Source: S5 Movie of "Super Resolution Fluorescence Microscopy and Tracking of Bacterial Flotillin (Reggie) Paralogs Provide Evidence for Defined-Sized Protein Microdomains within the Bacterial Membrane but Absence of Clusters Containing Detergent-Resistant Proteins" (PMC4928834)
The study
The authors use fluorescence microscopy and particle tracking in live cells of the rod-shaped bacterium Bacillus subtilis to study how membrane proteins are arranged and how they behave over time. They focus on two flotillin paralogs, FloA and FloT, and on proteins proposed to be associated with them.

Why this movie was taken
NfeD2 is a protein of unknown function whose gene is co-transcribed with floT, and it is a putative FloT partner. Cells in late exponential growth express NfeD2 fused to YFP from the original gene locus, so the signal reports where NfeD2-YFP is. Cells were immobilised under an agarose pad. There is one panel, one fluorescence channel shown in grey, with several cells in the field. Frames are 400 ms apart, 20 frames in the file, played at 6 frames per second. No clock or scale bar is visible in the frames checked. The microscope is not stated for this movie; it is probably laser epifluorescence with an EMCCD camera. Companion movies show FloA-YFP, FloT-YFP and KinC-YFP at the same interval.

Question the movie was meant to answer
How is the NfeD2-YFP signal distributed in the cells, and how does it behave over time?

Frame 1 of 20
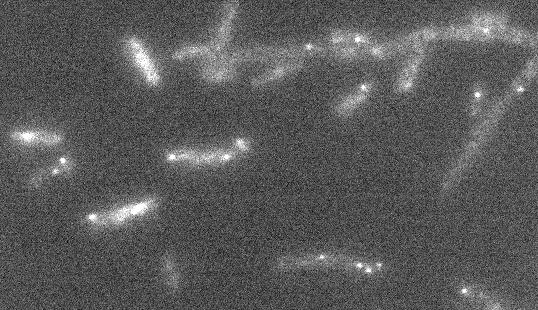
Each rod here is a live Bacillus subtilis cell, or a chain of them, making NfeD2-YFP from its own gene locus, so the signal should follow the protein at near-native levels. NfeD2 is a membrane protein co-transcribed with floT. In other work, flotillins such as FloT form oligomeric assemblies that move within the fluid membrane and affect its organisation and the proteins in it. NfeD2's function is unknown; if it partners FloT, it would be expected to gather in similar mobile assemblies. The experiment probes this by following its clusters every 400 ms.

At the start, NfeD2-YFP is already unevenly distributed. Many cells hold one to four compact foci, near the cell ends and along the flanks, over a weaker signal filling the rod outline. The foci probably contain several molecules each, while the weaker signal could be dispersed NfeD2-YFP, clusters out of focus or autofluorescence. Some rods are bright along much of their length and others faint with hardly any foci; expression may differ between cells, but focal depth and overlap in the crowded chains could also explain this. A single frame cannot show whether foci are anchored or diffusing, nor whether FloT is in them.

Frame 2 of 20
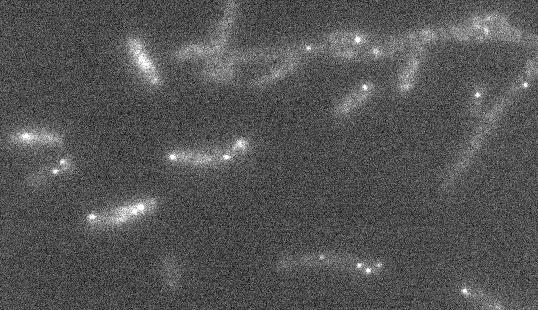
Over 400 ms most NfeD2-YFP assemblies hold their place while at least one shifts, so the population does not behave uniformly. Foci near the ends of the isolated rods, and the group toward one end of the long chain at the bottom, return at nearly the same positions. By contrast, the focus in the long slanting rod lies further along the cell axis, by about half a cell width, while its cell has not moved. That suggests a cluster diffusing in the membrane, though one step cannot separate diffusion from directed motion.

In one bright rod, an elongated patch now resolves into two neighbouring foci. They were probably separate from the start and hidden while the rod's signal was saturated; their sites do not move apart, so this is not splitting. The single focus midway along the bottom chain has weakened, through bleaching or leaving focus. The dispersed signal also dims in all the isolated rods, by about a fifth, more likely from bleaching of YFP or autofluorescence than from protein loss this fast.

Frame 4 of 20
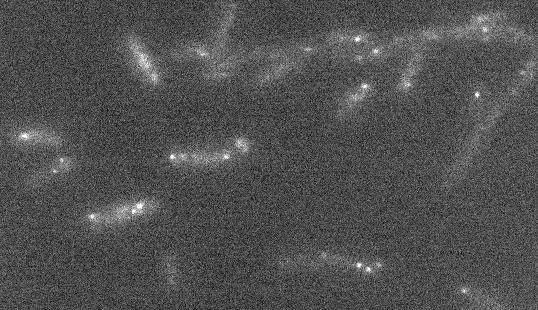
NfeD2-YFP assemblies continue to divide into stable and changeable ones. In the isolated rods, foci near the cell ends and in the paired cluster stay within a fraction of a cell width over 800 ms. The pair keeps its spacing, which favours two separate neighbouring assemblies over one drifting apart. These clusters are probably confined or very slow in the membrane, though nothing here identifies an anchor.

The long slanting rod's focus holds for one frame, then disappears there as a spot about half as bright appears almost a cell width further along. It could be the same cluster moving in a jump, or one fading while another enters focus. In the crowded chain, one assembly dims by half and then returns at the same place brighter than before, and a faint spot toward the chain's far end roughly doubles in brightness; movement through focus explains this more readily than assembly so quickly.

The dispersed signal keeps dropping across many cells, and the two close foci in the small cell at the left edge of the field weaken in place, consistent with bleaching. The bottom chain's middle focus also drops sharply in the last step, by bleaching or by leaving focus.

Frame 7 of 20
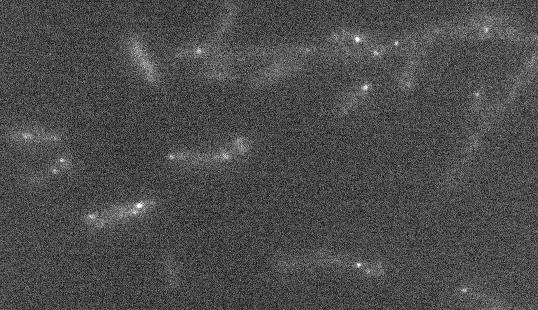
Over 1.2 s NfeD2-YFP assemblies change more in brightness than in position. The strongest clusters in the crowded chain and the small rod below it stay put, as does the brighter member of the pair in the bright rod, while its neighbour fades beside it. In the long chain at the bottom, one of two neighbouring foci drops to about half its brightness in the last step while the other holds, and the single focus midway along that chain is lost. Such selective loss fits bleaching of clusters with few fluorophores, or movement out of focus; dissolution is possible but not shown.

Bleaching cannot explain the gains. In the crowded chain the focus that had dimmed and returned brightens further before falling back, and a faint spot appears beyond the two established foci, strengthens, and persists nearly in place, so a cluster probably entered focus and then lingered. A mid-cell spot also emerges in the long slanting rod, too far from earlier foci to link as one track. The focus near the bend of the curved central rod dims, partly recovers 400 ms later and dims again at the same site, suggesting a confined cluster fluctuating in depth or emission. Dispersed signal continues to decline.

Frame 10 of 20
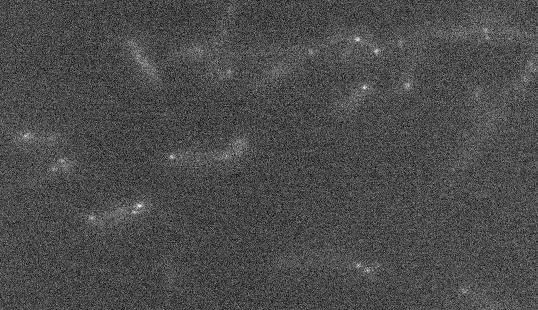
NfeD2-YFP assemblies keep their sites while their brightness changes, so over these 1.2 s confinement remains the main behaviour. The two established foci in the crowded chain, the focus in the small rod below and the end focus of the curved central rod stay within a fraction of a cell width. The bright rod's pair also keeps its spacing.

In the bottom chain, the focus that had halved stays visible at its site without clearly recovering, while its partner now fades to a similar level. This fits bleaching of each cluster at different moments, or small depth changes, and argues against complete dissolution of the first. A focus also strengthens at the end of the short rod beside the crowded chain, probably by entering focus, though recruitment is possible.

Other clusters are transient: the late arrival in the crowded chain fades within about 400–800 ms, so its stay was brief. The long slanting rod's mid-cell spot fades while weak spots come and go near its upper end. One of these lies at the site the rod's first bright focus had left, so that cluster, or another retained at the same place, may have returned; the gaps prevent linking them. Dispersed signal declines further, to about a quarter of its starting level, consistent with bleaching.

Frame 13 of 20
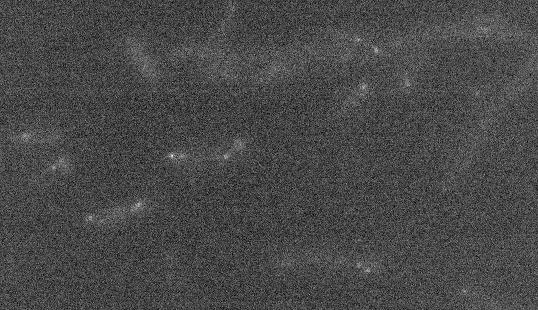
NfeD2-YFP assemblies still mostly fluctuate around fixed sites over these 1.2 s, and neighbouring clusters vary independently. In the bright rod, the stronger member of the pair dims while its partner sharpens, then only the first site stands out. Two foci in the small cell at the left edge of the field also trade prominence, the one nearer the cell end brightening before the one on the flank. The flank focus also sits about a quarter of a cell width closer to its partner than before, so it has some freedom to move around its site. Small depth movements or emission fluctuations could explain the brightness changes; exchange of NfeD2 between clusters is possible but not shown.

In the small rod below the crowded chain, a long-stable focus stays bright for two more frames, then abruptly weakens by more than half and broadens. The curved rod's end focus remains sharp at that moment, so field-wide defocus is unlikely; local movement in depth or loss of a few fluorophores fits better. The curved rod's focus near the bend also weakens and returns near the same site, supporting confinement. In the crowded chain, one established cluster fades while its neighbour dips and recovers, consistent with bleaching of the first, as is the weakening dispersed signal.

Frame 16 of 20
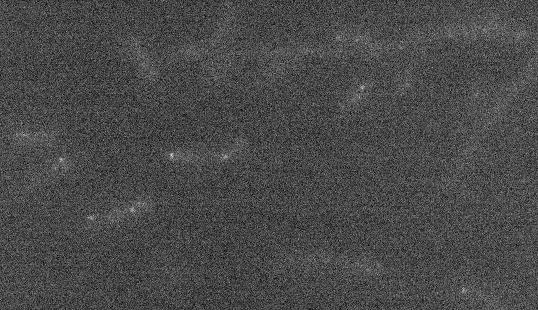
NfeD2-YFP assemblies keep reappearing at earlier sites, so confinement still fits better than wandering over these 1.2 s. The curved rod's inner focus, near the bend, almost vanishes for one frame, then returns in place while the focus at its other end stays visible. The small rod's focus, which had weakened and broadened, sharpens again within a fraction of a cell width of its site but stays at little more than half its earlier brightness. The sharpening favours movement in depth, while the missing brightness leaves some fluorophore loss possible.

Neighbouring clusters again trade prominence. In the bright rod the outer member of the pair dims as the inner one stands out, and in the left-edge cell the focus nearer the cell end overtakes the one on the flank; the spacing changes little, so neither pair looks like one cluster hopping.

Other sites do not recover yet. One crowded-chain focus is lost after the next frame, its neighbour nearly vanishes and comes back only weakly, and the bottom chain's pair switches brightness before both fade, probably from bleaching and defocus. A one-frame spot elsewhere in the crowded chain could be a mobile cluster or noise, while the focus at the end of the lower-right cell dips and strengthens again in place.

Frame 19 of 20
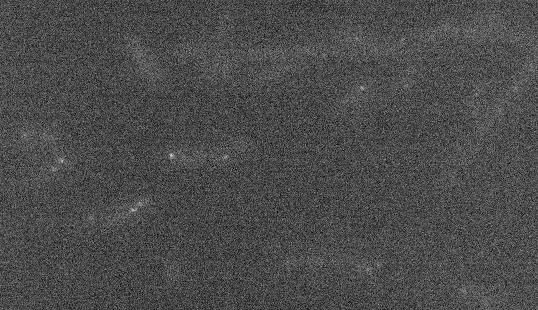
NfeD2-YFP assemblies continue to dim and return at their old sites, the pattern expected of confined clusters moving slightly in depth or fluctuating in emission. The clearest case is the small rod's focus, which brightens strongly for one frame and then falls back, without leaving its neighbourhood. In the bright rod, the outer member of the pair stands out first, both blur 400 ms later, then both sharpen together with their spacing kept, further evidence of two assemblies rather than one hopping. The left-edge cell likewise shows both its foci at once. The bottom chain's pair reappears faintly at its old position for one frame, after which one member remains, so its fading was not wholly bleaching.

The curved rod's end focus dips for one frame and recovers in place, while its inner focus weakens and then returns. In the crowded chain, the two established sites light up together for one frame after one of them had been lost, which points to retained clusters better than to new mobile ones. Elsewhere the lower-right cell's focus disappears for a frame, the bright rod's focus at its far end fades, and a faint spot emerges in the long slanting rod. This last spot could be a mobile cluster, but bleaching and noise now limit tracking.

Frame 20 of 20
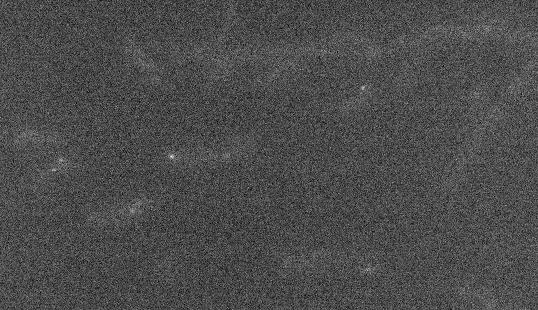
NfeD2-YFP assemblies end the movie as they have mostly behaved, holding their sites while their brightness varies. Over this last 400 ms the curved rod's end focus and the small rod's focus stay sharp and in place, while the bright rod's pair blurs toward one patch around its inner member, so local depth movement or emission fluctuation is likelier than field-wide defocus. In the left-edge cell both foci stay sharp at nearly the same spacing, with the flank focus having gained on the one nearer the cell end. The faint spot in the long slanting rod is gone, too brief to call a track.

Across about 7.6 s, NfeD2 appears as discrete membrane clusters, the lasting ones largely confined and a few others possibly mobile. Bleaching biases that picture, because only the brightest clusters can still be followed and dim, fast ones would be missed. Clustering is compatible with a FloT partnership, but FloT is not imaged here, so neither association nor co-movement is tested.

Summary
NfeD2-YFP, made from its own locus, gathers into a few compact membrane assemblies per cell over a weaker dispersed signal. From 0 to 1.2 s, the lasting assemblies hold their sites near cell ends and along the flanks, while the focus in the long slanting rod shifts by about half a cell width and is then lost from its site; a weaker spot is back there at 2.8 s. By 3.6 s, the dispersed signal has fallen to about a quarter, most simply through bleaching, but foci in the curved rod, the small rod and the crowded chain remain in place. Between 3.6 and 6.0 s, several foci dim, some returning at the same site, and neighbours vary independently. At 7.6 s, the curved rod's end focus, the small rod's focus and the left-edge pair are still within about a quarter of a cell width of where they began. Confined clusters that move slightly in depth or fluctuate in emission fit this best. Anchoring, very slow diffusion or a membrane barrier could each confine them; the movie does not say which. In other work, FloT-YFP foci move along random paths in or next to the membrane (PMC3551649); FloT is not imaged here.

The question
NfeD2-YFP is distributed as discrete foci, often one to four per cell, plus a weaker signal along the rods. The lasting foci stay within a fraction of a cell width over seconds, changing mainly in brightness; a few others shift or appear briefly and may be mobile. Of the clear foci in the first 2.4 s, about 80% still have a focus at the same site 2.4 s later. The same measure in the companion movies, at the same interval, gives about 78% for FloT-YFP but only 31–36% for KinC-YFP and FloA-YFP. NfeD2 clusters are therefore about as persistent as FloT clusters, though bleaching and crowding differ between movies. The movie answers distribution clearly: frames 1 and 4 show it best, frame 1 being saturated in the brightest cells. It answers behaviour partly: frames 1, 4, 10, 16 and 20 show the curved rod's and small rod's foci at nearly unchanged sites, and frames 1 to 4 show the slanting rod's change. Bleaching, focal depth and 400 ms gaps prevent reliable tracking of faint or fast clusters. Partnership with FloT is not tested.

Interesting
1. Several lasting foci sit near cell ends. NfeD2 may be retained at poles or division sites, perhaps by curvature or a partner protein. I am moderately sure of the position but unsure of any enrichment, since septa are not marked. Membrane staining and mapping foci against cell length would test it.

2. Close pairs in the bright rod, left-edge cell and bottom chain keep their spacing to within about a quarter of a cell width while varying independently. They are probably separate assemblies confined near each other, or on opposite sides of the cell. I am fairly sure they are distinct, but not of the cause. Three-dimensional super-resolution imaging, or photobleaching one member, would test separation and exchange.

3. Cells differ: one isolated rod starts bright along its whole length yet shows few lasting foci, while dimmer cells have sharp ones. Clustering may not simply follow NfeD2 level; autofluorescence, focus, saturation or poor cell health could also explain this. I have low confidence. Untagged controls, z-stacks, a viability stain and titrated expression, with and without *floT*, would test it.

